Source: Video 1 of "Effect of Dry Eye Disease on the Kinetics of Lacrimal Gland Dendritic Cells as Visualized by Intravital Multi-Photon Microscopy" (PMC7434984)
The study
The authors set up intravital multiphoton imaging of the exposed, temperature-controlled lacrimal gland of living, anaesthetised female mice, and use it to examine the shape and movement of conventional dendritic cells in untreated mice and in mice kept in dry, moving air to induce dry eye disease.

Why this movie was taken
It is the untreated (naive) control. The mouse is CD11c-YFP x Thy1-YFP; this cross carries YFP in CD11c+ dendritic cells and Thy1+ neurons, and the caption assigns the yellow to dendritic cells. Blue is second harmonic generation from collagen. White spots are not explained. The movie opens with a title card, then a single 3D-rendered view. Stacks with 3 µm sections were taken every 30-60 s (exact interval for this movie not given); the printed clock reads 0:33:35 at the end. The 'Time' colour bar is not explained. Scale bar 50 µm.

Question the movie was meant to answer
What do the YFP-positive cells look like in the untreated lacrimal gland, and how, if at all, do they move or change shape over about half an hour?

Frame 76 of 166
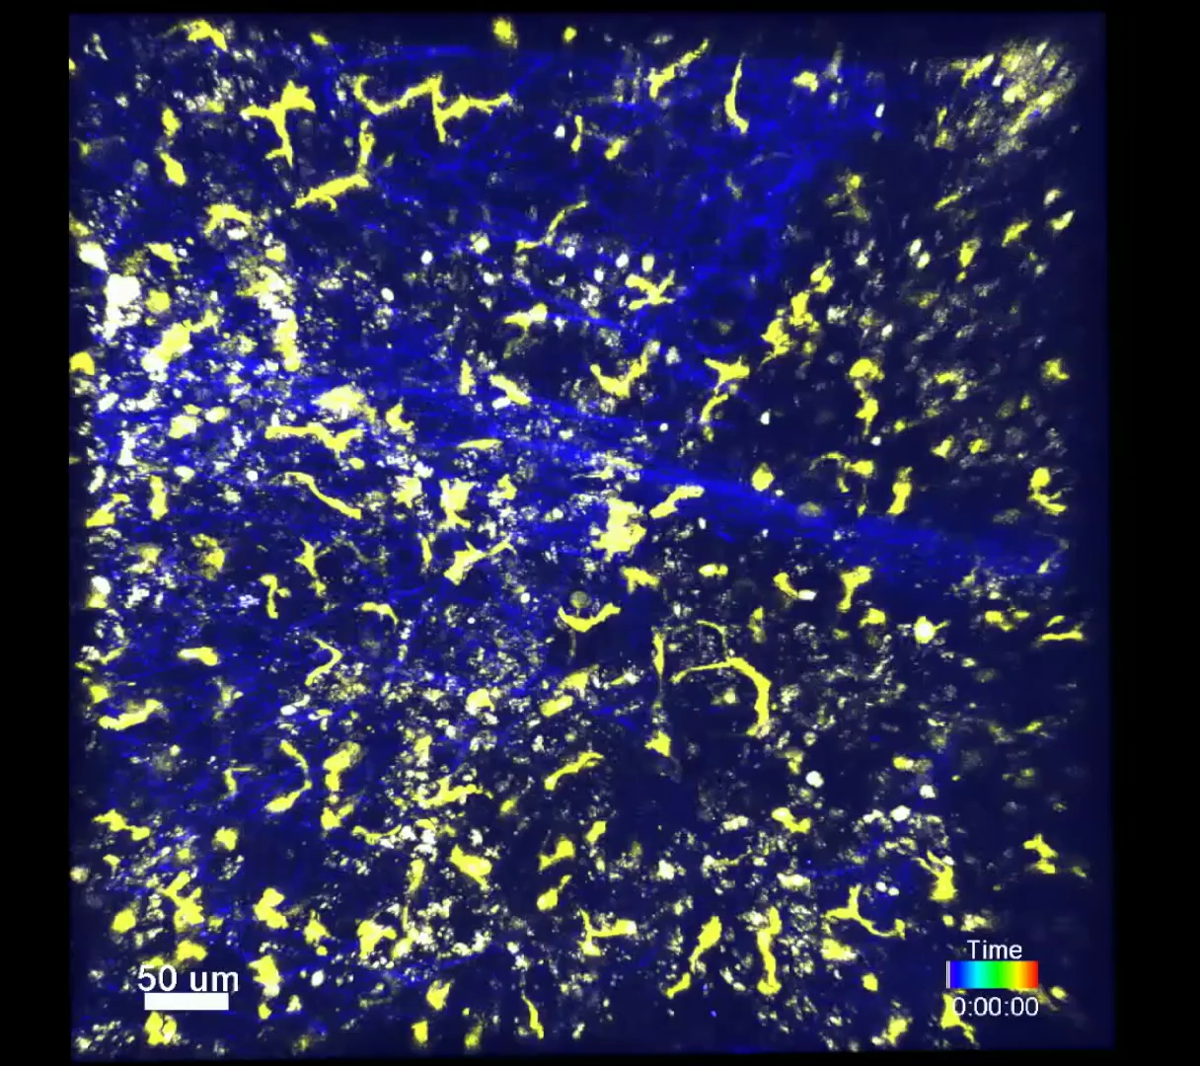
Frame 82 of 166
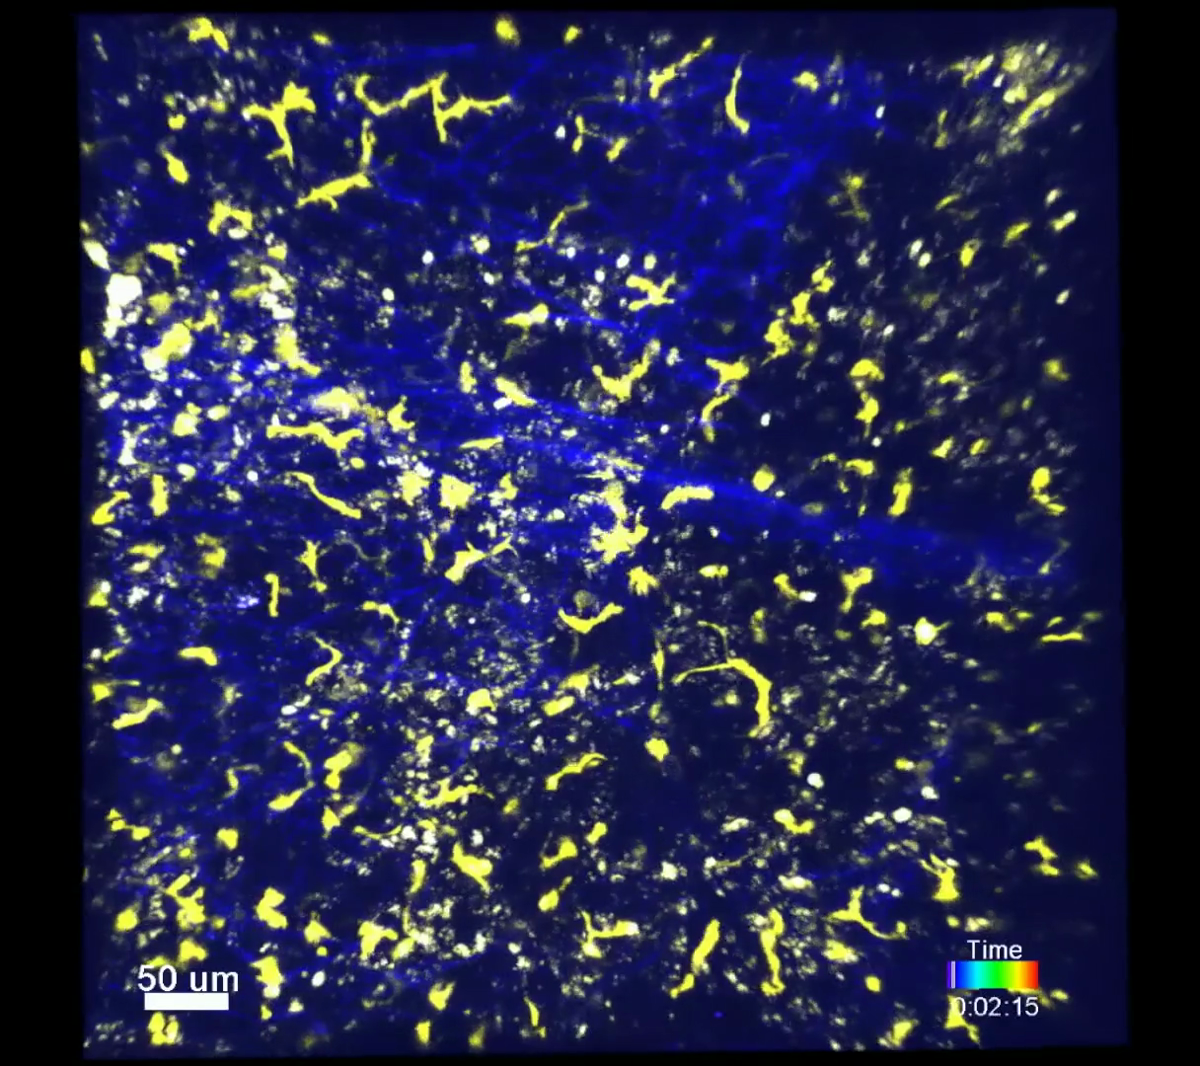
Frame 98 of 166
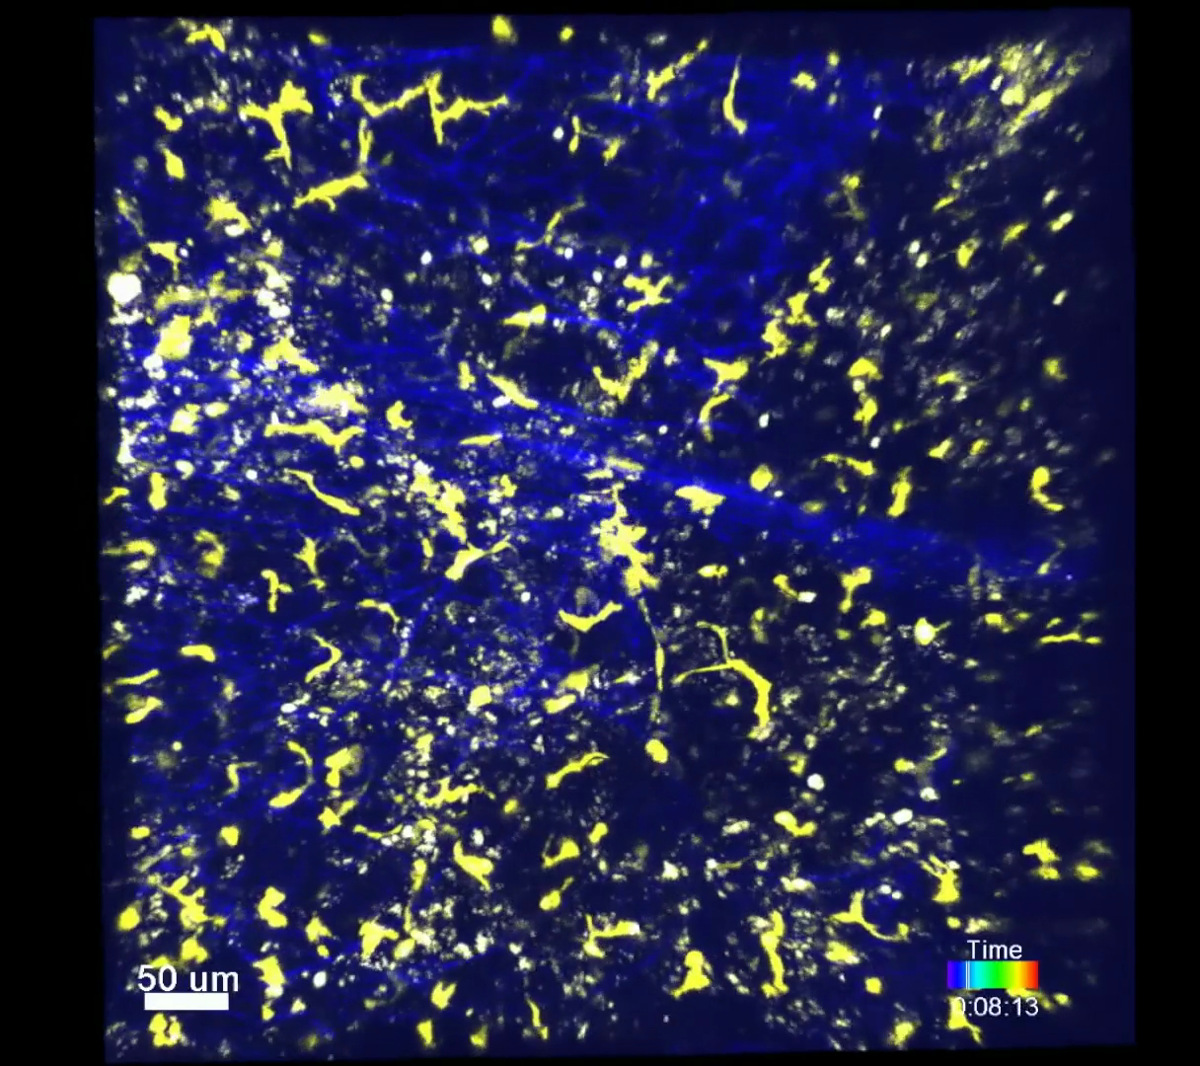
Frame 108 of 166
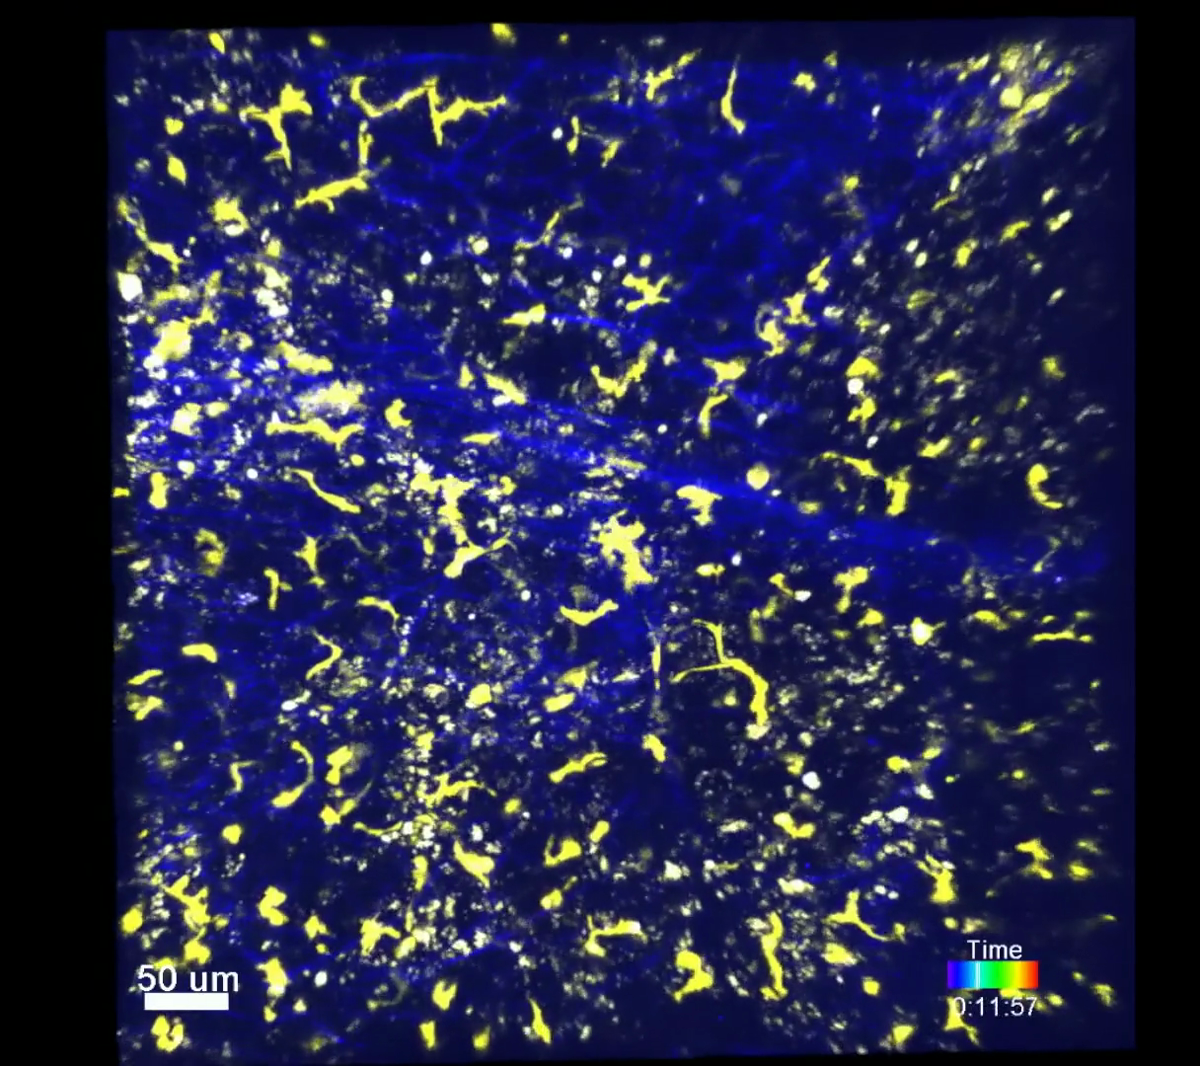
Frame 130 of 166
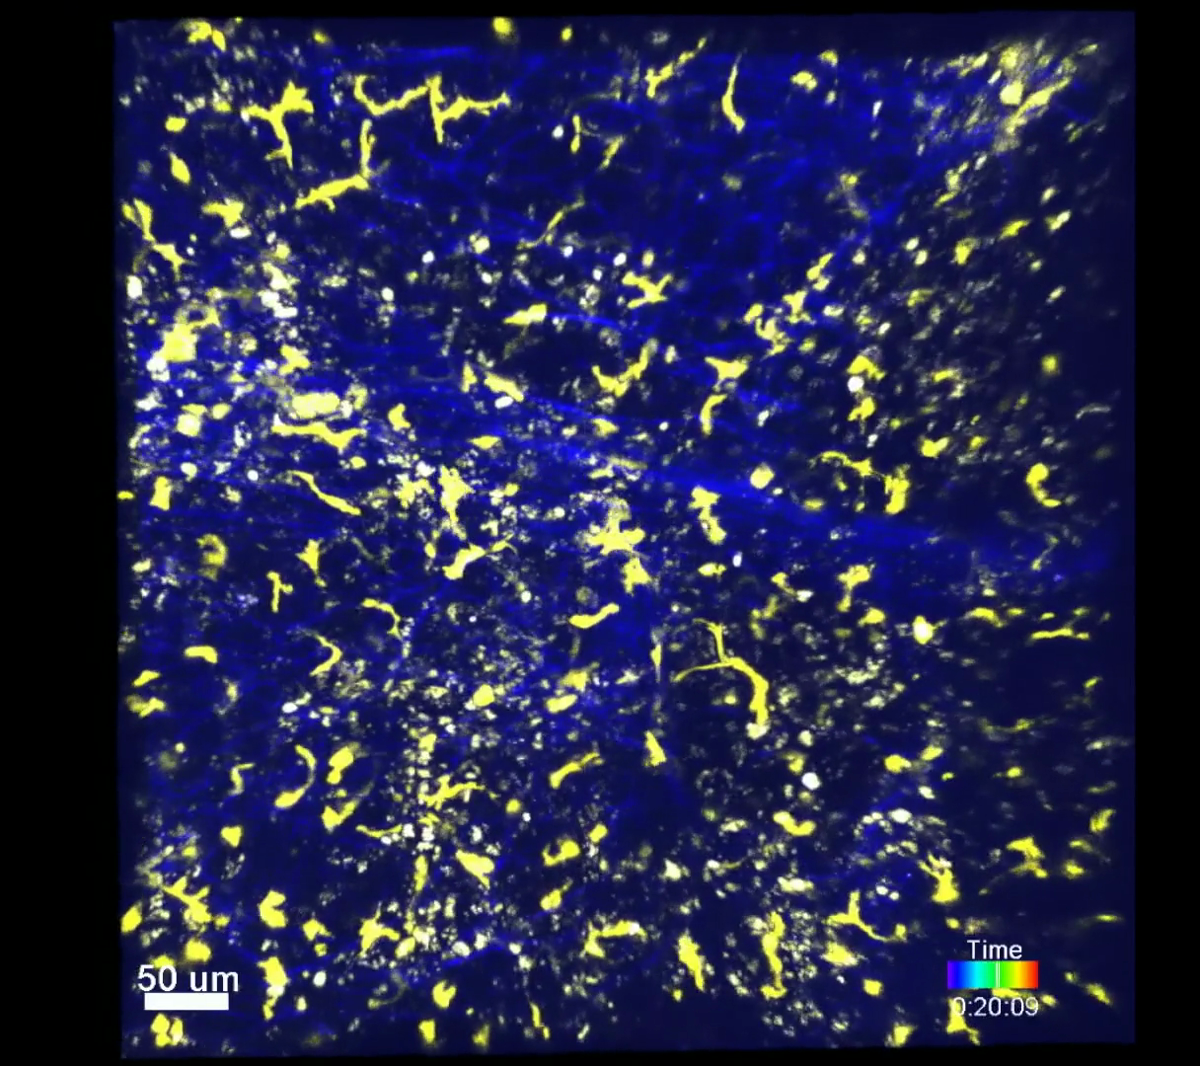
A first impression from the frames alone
Restless cells seem concentrated near white granules, static branched cells in granule-poor meshwork. Frames: the large branched cells in the meshwork hold their outlines for the whole clock, while many of the remodelling cells sit in or beside patches of white granules. There are exceptions: the long arched cell borders a granule field and stays still, and so do some slender and Y-shaped cells below the strand. Inference: the granules might be epithelial secretory or lipofuscin-like material, debris, or phagocyte contents, and they may mark a niche that stimulates probing. Alternatively the two zones hold different YFP-positive types, or crowding there makes overlap look like remodelling.

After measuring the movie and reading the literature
Granules barely predict which immune cells are restless
In one untreated mouse tear gland a minority of dendritic-type cells change shape strongly, but they are almost as common in granule-poor as in granule-rich surroundings (7 of 40 against 9 of 40 sites), and most of them lie near one collagen band.

The first reader suggested that restless YFP-positive cells in the untreated lacrimal gland sit among white granules, while branched cells in the granule-poor collagen meshwork hold still. The split in behaviour is real; the granule rule is not supported.

After drift removal, 16 of 80 cell sites change shape strongly over six minutes and 64 do not. Crops show crawling and reshaping beside the collagen strand and fixed outlines in the meshwork, where 4 of 5 sites are still.

Strong changers are almost equally frequent in granule-rich and granule-poor halves: 9 of 40 and 7 of 40. The lower field has twice the meshwork's granule cover, yet the same median change (0.17 and 0.18), although only five meshwork sites could be scored. Of its 17 most granule-surrounded sites, one is strongly changing. The four-week dry-eye movie, which also has granules, shows no relation; the two-week movie cannot test it.

Some measurements go against me. A weak correlation is present at about 15 µm (rho 0.19 to 0.30 across masks, p 0.013 to 0.048), and an independent intensity measure gives 0.24 to 0.28. It loses significance when granule pixels are masked or edge sites dropped (p 0.07 to 0.13). A small local effect therefore cannot be excluded, but a link as strong as 0.4 would have been found in 97% of trials.

Restless cells mostly share a place: 11 of 18 sites within about 54 µm of the strand change strongly, against 5 of 62 elsewhere. Granules are also dense beside the left of the strand, which may be why the two seemed joined, and away from the strand granule-rich and granule-poor sites are alike. This alternative is itself provisional. I drew the strand after seeing the activity, its chance level is 0.004 to 0.07 by lag, an automatically traced ridge failed (p 0.29), and collagen signal does not predict activity in the dry-eye movie. Merging cells in projection add apparent change at one site.

What the strand contains is untested. A septum with ducts or vessels and a different cell population is only inference, in line with niches known in salivary gland and with still and crawling CD11c-YFP cells in skin. The source paper pools cells, calls naive movement sampling with minor displacement, and shows still branched cells; none of its six figures maps activity against granules.

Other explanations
1. Granules (or what they mark) locally promote probing, about 15%. For: rho 0.19-0.30 at about 15 µm under every mask (p 0.013-0.048), near-strand rho 0.42, near-strand medians 0.56 (n=11) against 0.42 (n=7). Against: 9 of 40 versus 7 of 40 strong changers, quiet granule-rich lower field, p 0.07-0.13 once granule pixels are masked, p 0.07 without edge sites, no relation in movie 3.
2. Crowding or overlap in projection looks like remodelling, about 15%. For: cells merge and part at the left strand site; crowding rho 0.3 in movie 3. Against: crowding rho about 0 in this movie, and a well-separated strand cell (x 750) plainly reshapes.
3. Segmentation, flicker or registration artefact, about 10%. For: the edge site x124 (change 1.00) is probably one; masking granule pixels weakens the correlation. Against: granule-rich lower cells score still in the same pipeline; the two measures agree at rho 0.70.
4. Different YFP+ cell types in different zones: compatible with the best explanation, not testable with one reporter.

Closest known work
Nearest: PMC2583051 (passages opened), CD11c-YFP skin at steady state: epidermal cells still, dermal cells crawling at 3.7 µm/min. Same: still and mobile CD11c-YFP cells by compartment. Differs: skin, and no granule test in the passages read.
PMC7619197 (passages opened): salivary gland CD11c+ macrophages on epithelium, CD11c-negative ones by vessels and nerves. Same: anatomical niches; differs: no motility in the passages read.
PMC8766464 (passages opened): salivary cDCs about seven-fold enriched in the ductal fraction. Same: CD11c+ types differ by location; differs: isolated or fixed tissue.
PMC10624656 (abstract only, a check, not opened): lipofuscin-like autofluorescence in microglia, relevant only to granule identity.
Left as new: nothing established. A granule-probing link in lacrimal gland did not appear in my searches, but it is not supported here.

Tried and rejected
A first granule map counted cell rims as granules and gave rho 0.21; replaced by puncta present in both channels and away from cell masks. A check returned no output and was rerun more lightly as a check. Local collagen brightness as driver: p 0.06, not repeated. Automatic ridge as the strand: p 0.29. Edge sites removed: granule rho 0.19 at 25 and 40 px, p 0.07. True depth could not be tested in rendered projections.

